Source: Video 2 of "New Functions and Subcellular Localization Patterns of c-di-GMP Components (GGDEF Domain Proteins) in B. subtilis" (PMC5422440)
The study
The authors combine gene deletions, overexpression and fluorescence microscopy to ask how the enzymes that make the second messenger c-di-GMP relate to YdaK, a c-di-GMP receptor linked to exopolysaccharide production in the bacterium Bacillus subtilis.

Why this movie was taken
It follows one of the c-di-GMP synthases, DgcK, in living cells. Exponentially growing cells of the undomesticated strain NCIB3610 make DgcK fused at its C-terminus to the yellow fluorescent protein mV-YFP, from a xylose-inducible promoter at the amyE locus, about 45 min after adding 0.1% xylose. DgcK is predicted to have transmembrane helices and a GGDEF domain. Cells lie under a thin agarose pad. The single greyscale panel shows YFP fluorescence (brighter means more fusion protein), with continuous 515 nm illumination. Frames are 100 ms apart; playback is 15 frames per second. Scale bar 2 µm.

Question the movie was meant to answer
Where in the cell is the DgcK fusion found, and how does its signal behave over time?

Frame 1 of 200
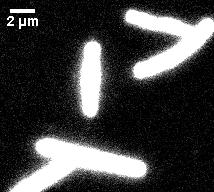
These rod-shaped *Bacillus subtilis* cells have been induced to make DgcK-mV-YFP, and every cell in the field is carrying strong signal about 45 min after xylose was added. DgcK is a diguanylate cyclase: such enzymes typically pair their GGDEF domains to join two GTP molecules into c-di-GMP. In *B. subtilis* this messenger restrains motility through the receptor YpfA, is degraded by PdeH, and can be bound by YdaK, a membrane protein linked to exopolysaccharide production. DgcK's predicted transmembrane helices should anchor it in the membrane, so c-di-GMP could be made close to a membrane receptor, though whether that creates a local pool is a guess here.

The experiment asks whether the fusion spreads around the envelope, gathers at particular sites, or moves. This frame cannot yet tell: the signal is saturated from pole to pole, hiding any difference between membrane and cytoplasm or any clusters. The isolated cell is about 6 µm long, and neighbouring cells touch or overlap, so their signals merge.

The xylose promoter sets the amount of protein, so brightness says little about native DgcK levels. Over about 20 s, growth and new synthesis should be negligible; continuous excitation should bleach YFP, perhaps uncovering the protein's arrangement.

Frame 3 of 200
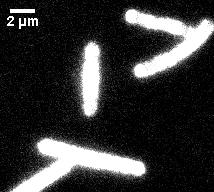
The pool of fluorescent DgcK-mV-YFP is shrinking fast: within 200 ms, all the cells appear narrower and the haze around them fades. Photobleaching under continuous excitation explains this best, because every cell fades at once and neither degradation nor dilution by growth could act so quickly. The cells themselves have not thinned; their dimmer edges have simply dropped below the display limit.

The first hint of arrangement appears in the two cells that meet or cross. Near one exposed pole of each, a slightly dimmer line now sets off a rounded, still-saturated cap from the rest of the rod. DgcK is therefore possibly enriched at these poles, but curved polar membrane seen in projection could also look brighter. The isolated cell argues against a uniform pattern, as a few dimmer specks appear toward its ends without a clear cap. Most of each cell remains saturated, so membrane and cytoplasm still cannot be told apart, and no movement of DgcK can be followed.

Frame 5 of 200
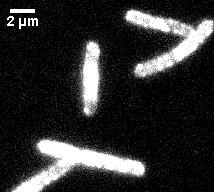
Bleaching has now taken parts of several cells below saturation, and DgcK-mV-YFP proves unevenly bright along their length. In the isolated cell both ends dim while the middle stays saturated. In the curved cell dimming begins at and just behind the free pole, then extends toward mid-cell over the next 100 ms. This spread need not mean that DgcK is moving: as the whole cell fades, its weaker regions simply drop below the limit first.

The earlier suggestion of polar enrichment now looks weaker, because the curved cell's cap has dimmed much like its flank. Its tip keeps a slightly brighter margin, which would fit membrane-anchored DgcK but could equally be residual saturation. The brighter middles may hold more protein, or simply lie in better focus or stronger illumination.

The fine speckle is probably detection noise near the saturation limit, not DgcK clusters. The lower long cell remains saturated, probably because it started brighter.

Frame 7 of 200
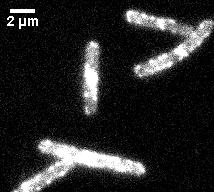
DgcK-mV-YFP now looks patchy within the cell envelope, as bleaching brings most of the remaining signal below saturation. In the curved cell, the bright half shrinks over 200 ms to a compact patch just under 1 µm long near mid-cell, with a sharp step to a dimmer band beside it. That step is too abrupt for uneven illumination or a gradual change in focus, so the earlier focus explanation weakens here. The patch could be a membrane region rich in DgcK, or a forming septum, where extra membrane would add signal without true enrichment. The upper cell also keeps a patch partway along its length, and the isolated cell a broader central one.

Brighter stretches along both flanks of the curved cell and a rim at its free pole favour membrane anchoring, though noise is still strong. A spot on its flank stands out for one frame and then merges into a brighter stretch; noise, bleaching or DgcK diffusion could each explain that.

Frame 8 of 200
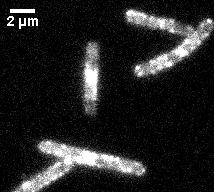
DgcK-mV-YFP now proves patchy in the lower long cell too, as bleaching finally brings most of it below saturation. A saturated block about 1.5 µm long remains near mid-cell, mostly beyond the contact with its neighbour, so overlap alone is unlikely to explain it. Toward the free pole, one bright stretch lies along one flank and another farther on along the opposite flank. Such one-sided patches fit DgcK in separate envelope regions better than a freely mixing cytoplasmic pool, though one noisy frame cannot settle it.

The isolated cell keeps its broad central block while both ends dim, and the curved cell's mid-cell patch fades in place. Saturation widens each block, so its length cannot yet tell a narrow structure such as a division septum from a broader cluster. Only further bleaching can narrow the choice.

The isolated cell's small bright spots near its poles disappear within 100 ms. Noise or bleaching could explain this as easily as diffusion, so DgcK movement remains unproven.

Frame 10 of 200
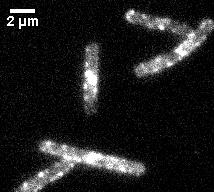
DgcK-mV-YFP now resolves into discrete spots along the cell edges, as bleaching lowers the brighter background around them. In the cell running out of the field, the spot nearest its visible end holds its place over 200 ms and another along its flank persists for at least 100 ms, so these are more likely local DgcK accumulations than single-frame noise. The upper cell's patch narrows to a spot on one flank, and the isolated cell keeps a compact central patch, with bright flanks just beyond it. Both patterns favour membrane anchoring.

The lower long cell offers the first real hint of movement: the dimmer gap beside its mid-cell block fills in within 100 ms and does not reopen. Bleaching cannot brighten a region, so fluorescent DgcK probably spread into it by lateral diffusion, though fluctuation in the fluorescence or a slight focus change remains possible. The mid-cell patches stay roughly in place, whereas the curved cell's bright free pole fades, further weakening stable polar enrichment.

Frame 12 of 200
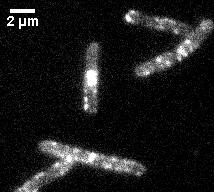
DgcK-mV-YFP now behaves like a membrane protein with both short-lived and more lasting accumulations. The isolated cell gives the clearest sign of change: a spot brightens on one flank toward a pole, and 100 ms later a second appears about 0.6 µm nearer that pole. Because the cells are bleaching overall, DgcK molecules probably diffused into these sites, although fluorophore blinking or a slight shift in focus could also brighten them. The flank spots in the cell leaving the field are gone after 200 ms, so their earlier persistence was brief.

The isolated cell's patch stays put and lies almost exactly at mid-cell, which keeps a division site possible despite its breadth of more than 1 µm. The lower long cell's block contracts to a spot of about half a micrometre as its surroundings bleach.

The upper cell keeps a bright rim around a dimmer centre at its free pole while the rest of the cell fades. That supports membrane anchoring, and polar enrichment, set aside earlier, remains possible in this cell.

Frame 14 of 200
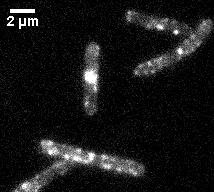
DgcK-mV-YFP is settling into a few compact spots while the dimmer pool around them keeps bleaching. In the upper cell, two spots on one flank, about 1.4 µm apart, brighten and sharpen over 200 ms in nearly fixed positions. Bleaching alone cannot raise a signal, so DgcK probably collected there, although blinking or a small focus shift could contribute. In single-molecule work, static DgcK diffuses at about 0.08 µm²/s and mobile DgcK at about 0.66 µm²/s (PMC7064775), which would carry a molecule roughly 0.25 or 0.7 µm in 200 ms. Stationary spots therefore suggest bound or clustered molecules.

The curved cell's mid-cell patch likewise shrinks to a compact spot, still at the place where its patch stood from the start. A septum there could light up at only part of its width, so this neither supports nor excludes one.

The upper cell's bright polar rim fades, so its possible polar enrichment was short-lived. In the lower long cell, signal rises at the free pole and along the flank between the contact and the persistent mid-cell spot, consistent with DgcK redistribution. The isolated cell loses its near-pole spots but keeps its central patch.

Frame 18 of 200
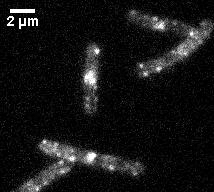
DgcK-mV-YFP now separates into steadier mid-cell accumulations and a population that turns over within a few hundred milliseconds. In the lower long cell, the neighbouring flank dims while the mid-cell spot stays put and strengthens to about twice the level of the cell body, briefly appearing as a narrow band across the cell before becoming a compact focus again. The band divides the rod into nearly equal parts of just over 4 µm, so this is probably two cells still joined at a septum: doubled membrane seen edge-on would brighten there, with or without local DgcK capture. No septum marker is present to confirm it. The isolated cell's patch is also central but broader and shows no cross-line.

Elsewhere, DgcK looks mobile. The curved cell's mid-cell spot spreads into a faint patch, while separate spots emerge around its free pole. Two spots appear on opposite flanks near one pole of the isolated cell, and only one remains, holding its place for about 200 ms. This edge pattern favours membrane diffusion with brief confinement, although blinking remains possible.

One of the upper cell's two flank spots is lost within about 200 ms, so at least that one was not a lasting cluster.

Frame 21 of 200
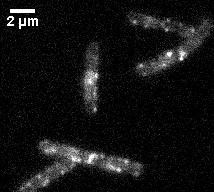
DgcK-mV-YFP keeps its mid-cell accumulations while spots elsewhere turn over. In the lower long cell, the mid-cell focus opens into two spots and then an oblique band, all along one line across the rod, at nearly twice the brightness of the cell bodies on either side. A septum between two daughter cells would look like this as its fluorescent DgcK shifts, since any part of the cross-wall can light up in turn, though a membrane or division marker would be needed to prove it.

The isolated cell's patch holds for 200 ms, then dims by about a quarter in the last frame while staying more than twice as bright as the cell halves. A drop of this size in one frame is within the flicker of so few fluorophores and does not show that DgcK has dispersed.

The isolated cell's flank spot stays put through 200 ms and vanishes by the next frame with no obvious successor nearby. Such an abrupt loss suggests one or a few fluorophores bleaching, blinking or leaving focus.

In the curved cell, a mid-cell spot lasts about 200 ms while another appears about 1 µm away on the opposite flank. Nearer the free pole, a flank spot apparently steps about 0.6 µm toward mid-cell in 100 ms, as membrane diffusion between brief pauses could produce, although one spot may have replaced another.

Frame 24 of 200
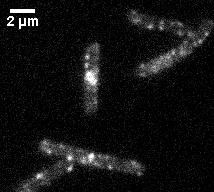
DgcK-mV-YFP holds its mid-cell sites, which brighten and dim from frame to frame around a slowly falling level. The isolated cell's patch recovers most of its brightness within 100 ms and stays bright through the next 200 ms. The lower long cell's focus re-forms as a compact spot, dims, then brightens again at the same place, as a fixed cross-wall between two cells would allow. DgcK molecules moving in and out of focus or of the site could produce this flicker, and so could blinking. Bleaching cannot separate these readings, because the light reaches trapped and mobile DgcK alike.

Elsewhere, confinement is brief. The curved cell loses its two mid-cell spots one after the other, gathers signal at its free pole for a single frame, and then becomes nearly even, fitting mobile DgcK in the membrane. In the cell leaving the field, one spot holds for 200 ms while its neighbour disappears. Two new spots on the isolated cell's flank appear too late to judge how long they last.

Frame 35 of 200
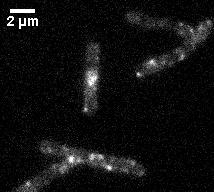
DgcK-mV-YFP keeps two long-lived accumulations, at the isolated cell's centre and across the lower long cell, while most other spots come and go in the membrane. The isolated cell's patch dims slowly but never disperses over this 1.1 s, and it begins to resolve into two adjoining foci. The lower long cell's mid-cell signal opens into two spots across the cell's width, then becomes uneven along it, yet it never falls below about 1.7 times the cell bodies beside it. Spots at both ends of a cross-line are what a septum or ring seen side-on would give, so a fixed division site remains the best reading there.

The cell poles host longer visits than before. A spot near one pole of the isolated cell persists or recurs for about 600 ms, and several spots outline the long cell's free pole before fading. The curved cell gains a bright spot at its tip that lasts at least 300 ms and is already dimming by the end, so DgcK probably pauses at poles without permanent polar anchoring, although bleaching and blinking also shorten these visits.

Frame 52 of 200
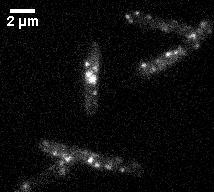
DgcK-mV-YFP stays concentrated at the centre of two rods while its other membrane visits are brief. In the lower long cell, a narrow oblique band marks mid-cell, dimming for a frame or two and then lighting up again along the same line, now whole, now as spots at one side. Over 1.7 s it averages more than twice the brightness of the cell bodies beside it. A septum joining two daughter cells fits this well, although without a division marker it remains an inference. In the curved cell, signal at its own mid-rod boundary also brightens for about a second before fading, so it too is probably a joined pair.

The isolated cell's central patch dims and brightens, then ends as adjoining bright foci while both cell halves stay dim. These foci keep their positions, so this is a fixed accumulation whose brightness flickers; newly arriving DgcK, blinking or a small focus change could each contribute.

That cell's pole spot vanishes within 600 ms, and one at the opposite pole also lasts only briefly. Several spots around the upper cell's free pole by the end support membrane anchoring, with only transient polar confinement.

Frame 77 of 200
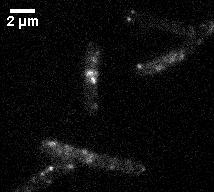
DgcK-mV-YFP is split between a mobile membrane pool and a few fixed sites. The isolated cell's central accumulation lasts through these 2.5 s as two foci about 0.6 µm apart lying obliquely across mid-cell; whichever is brighter makes it look like one patch, a band or a pair. It dims for a single frame early on, recovers, and ends dimmer, as bleaching predicts, but still far outshines the cell halves, so DgcK is probably retained there. The lower long cell's weaker mid-cell line recurs as paired spots, a single focus or a short oblique band, as an unevenly occupied septum would.

The poles are visited repeatedly: the curved cell's tip loses its spot and regains one several times at nearly the same place, and a spot at the upper cell's tip holds still for about half a second, its longest stay so far, as that cell's body fades. Repeated capture of diffusing DgcK could explain this, but with few fluorophores left, blinking could too. Both flanks of the curved cell briefly light up, supporting membrane anchoring, while one spot in the cell leaving the field recurs nearly in place over about 800 ms.

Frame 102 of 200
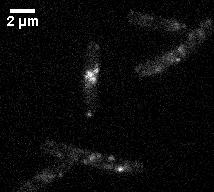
DgcK-mV-YFP keeps occupying mid-cell in two rods, and the lower long cell shows its cross-line most clearly. Its mid-cell signal passes from a single focus to a pair on opposite flanks, then to a narrow band spanning the cell, before fading to a dim patch, always on the same line and on average more than twice as bright as the cell bodies. DgcK unevenly filling a septum or ring would give these changing views, though a division marker would be needed to confirm one. By the end, a brighter spot lies on the flank more than 2 µm toward the free pole, so the strongest signal is not always at mid-cell.

The isolated cell's central pair of foci stays in place, about 0.65 µm apart, while extra spots appear briefly beside it in one cell half; its brightness falls and rises within a few hundred milliseconds. Molecules joining and leaving, blinking or focus could each cause this.

The poles remain temporary stops: the curved cell loses its tip spot, while the upper cell's returns and then disappears as its body looks more evenly filled, consistent with release into the membrane.

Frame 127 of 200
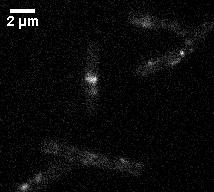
DgcK-mV-YFP stays at the isolated cell's central site throughout these 2.5 s, flickering but never emptying. Its lowest point comes about 800 ms in, when the site drops for one frame to roughly a third below its running level, yet remains about two and a half times as bright as the cell halves; within 100 ms it is bright again. It then alternates between one focus, two foci and a compact band across the cell, which is how it ends. With few fluorophores left, molecules moving or blinking would make such swings, and spots on the cell halves flicker in the same way. The movie therefore shows a lasting site, but not whether its DgcK is exchanged.

The lower long cell's mid-cell line appears as paired spots and then a short oblique streak, before fading to a dim patch that still exceeds the cell bodies. That fits a septum whose few remaining fluorescent DgcK molecules light different parts of it.

The curved cell gains spots near its free pole, brightest at the tip midway through, but its tip is dim again by the end. That supports repeated, temporary polar stays in the membrane, with bleaching and blinking still possible contributors.

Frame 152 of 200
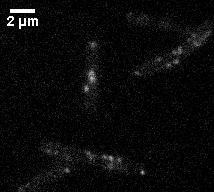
DgcK-mV-YFP now sits mostly in sparse, well-separated spots, as expected when bleaching leaves few fluorescent molecules. The isolated cell's central pair of foci stays occupied throughout these 2.5 s, brightening and dimming in place. Nearer one pole, a tip spot is followed within 400 ms by one about 0.7 µm inward; that spot holds for about 300 ms, disappears, and is back at the same place within another 300 ms, after which the tip lights up twice more. Diffusion between brief confinement sites fits this, although separate molecules or blinking could too.

In the lower long cell, the mid-cell line lights up strongly early on, and signal also gathers about 1.6 µm farther toward the pole away from the contact, where it becomes a pair across the cell and then a cluster. If the rod is two joined cells, as the mid-cell line suggests, this second site lies inside one daughter, short of its own middle, so DgcK also gathers away from septa for about a second.

Spots on both flanks of the curved cell, and of the upper cell for a moment, strengthen the case for membrane anchoring.

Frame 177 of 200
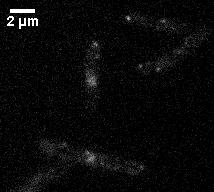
DgcK-mV-YFP is down to a few bright molecules, and the places they mark differ in how long they last. In the lower long cell, the cluster nearer the pole away from the contact loses its sharp foci within 400 ms and does not re-form as strongly. The mid-cell line sometimes sinks to the level of the cell bodies for a frame, then returns as a patch or short streak, and near the end brightens into a compact focus. Molecules arriving at a septum, or recovering from a dark state, could cause the rebound.

A small spot also appears beside the half that touches its neighbour, about 2.5 µm from mid-cell, and holds its place to within a few hundredths of a micrometre for over 2 s without fading. It sits about 0.2 µm outside the cell's usual bright rim, so it may be a particle next to the cell and is weak evidence for a DgcK site.

The isolated cell keeps its central accumulation. In the curved cell, the mid-rod boundary lights up several times over about a second, then fades. Its tip spot also comes and goes, and the upper cell's tip lights up sharply by the end, so polar stays still look temporary. Faint, even signal along the cell bodies is probably DgcK moving too fast to appear as spots, or lying out of focus.

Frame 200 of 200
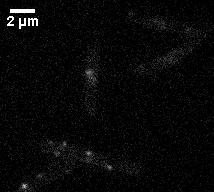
DgcK-mV-YFP ends the movie as a largely bleached membrane protein with a few lasting accumulations and many passing spots. The isolated cell's centre stays occupied, sharpening into two bright foci about 0.65 µm apart and then loosening to a dim spot and streak. It has outlasted nearly all other spots in that cell, so DgcK is probably held there, though nothing marks what holds it.

In the lower long cell, the mid-cell line fades, rebounds and ends as a flank spot, still averaging well over twice the cell bodies; a septum between two joined cells explains that best. The small fixed spot about 2.5 µm away persists for all 2.3 s without bleaching. It lies just outside the cell's bright rim, so it may not be DgcK in the membrane.

The upper cell also lights up midway along its length for about half a second, probably at its own boundary between two cells. The upper and curved cells lose their tip spots, briefly light up where they meet, and finish with only diffuse signal, as fast-moving or out-of-focus DgcK would give. Sharp spots in the lower cells argue against field-wide defocus. Whether any site makes c-di-GMP cannot be read from localization alone.

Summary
DgcK-mV-YFP behaves like a membrane protein that moves within the envelope and concentrates at a few places. At 0 s its signal saturates every cell, hiding any pattern. Continuous excitation then bleaches it, and by about 0.9 s patches and flank spots emerge; by 19.9 s cell bodies have fallen to about a tenth of that level. Averaging the frames after 2.4 s brings out what single frames hide: the signal outlines each cell, and the lower long rod is crossed by a bright oblique line about 0.4 µm wide that divides it into parts of 4.2 and 4.4 µm. It is probably two cells joined at a septum. The curved and upper rods have fainter mid-rod boundaries.

The isolated cell has no such line. Two foci about 0.6 µm apart stay near its centre until the end, flickering but never emptying. Most other spots last one or two frames. Pole spots come and go, the longest staying about half a second. In single-molecule work, most DgcK is static in the membrane, a minority is mobile, and poles and septum are preferred (PMC7064775). DgcK makes c-di-GMP, which YdaK can bind; the movie reports position, not synthesis.

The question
The movie answers this well for position and partly for behaviour. DgcK-mV-YFP lies along the envelope, at probable septa, in the isolated cell's two central foci and in temporary flank and polar spots (frames 10, 21, 102). The rim is brighter and more variable than the cell middle, whereas in the companion movie of the synthase DgcP-mV-YFP signal peaks in the middle of the cell's width. Its signal falls steeply through bleaching. Individual sites fade and recover within a frame or two, but fluctuations of similar size and memory occur in the cell halves, so diffusion, blinking and small focus changes cannot be told apart, and exchange at the lasting sites is not shown. Diffusion rates, cluster size and true dwell times remain unresolved. Expression is induced here, while native DgcK is reported at about 6 copies per cell (PMC7064775), so the native arrangement could differ.

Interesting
1. The isolated cell holds two DgcK foci about 0.6 µm apart near mid-cell for the whole unsaturated part of the movie. They may be clusters held by a partner such as YdaK, with which DgcK clusters can colocalize (PMC7064775), or an early division site. I am confident that the foci last, not about what holds them. Imaging with YdaK, FtsZ and a membrane dye, then FRAP, would test it.

2. The septum of the lower pair averages nearly three times the brightness of the cell body beside it. Doubled membrane seen edge-on could explain much of this, so true enrichment is uncertain. Comparing DgcK with a membrane dye or an unrelated membrane protein at the same septa would test it.

3. A spot beside the lower pair appears at about 15.2 s and then neither moves nor fades for 4.7 s, unlike every other flank spot. It lies about 0.2 µm outside the bright rim, so it may be a particle rather than a DgcK site. Repeating the imaging with a membrane dye and with cells lacking the fusion would test it.

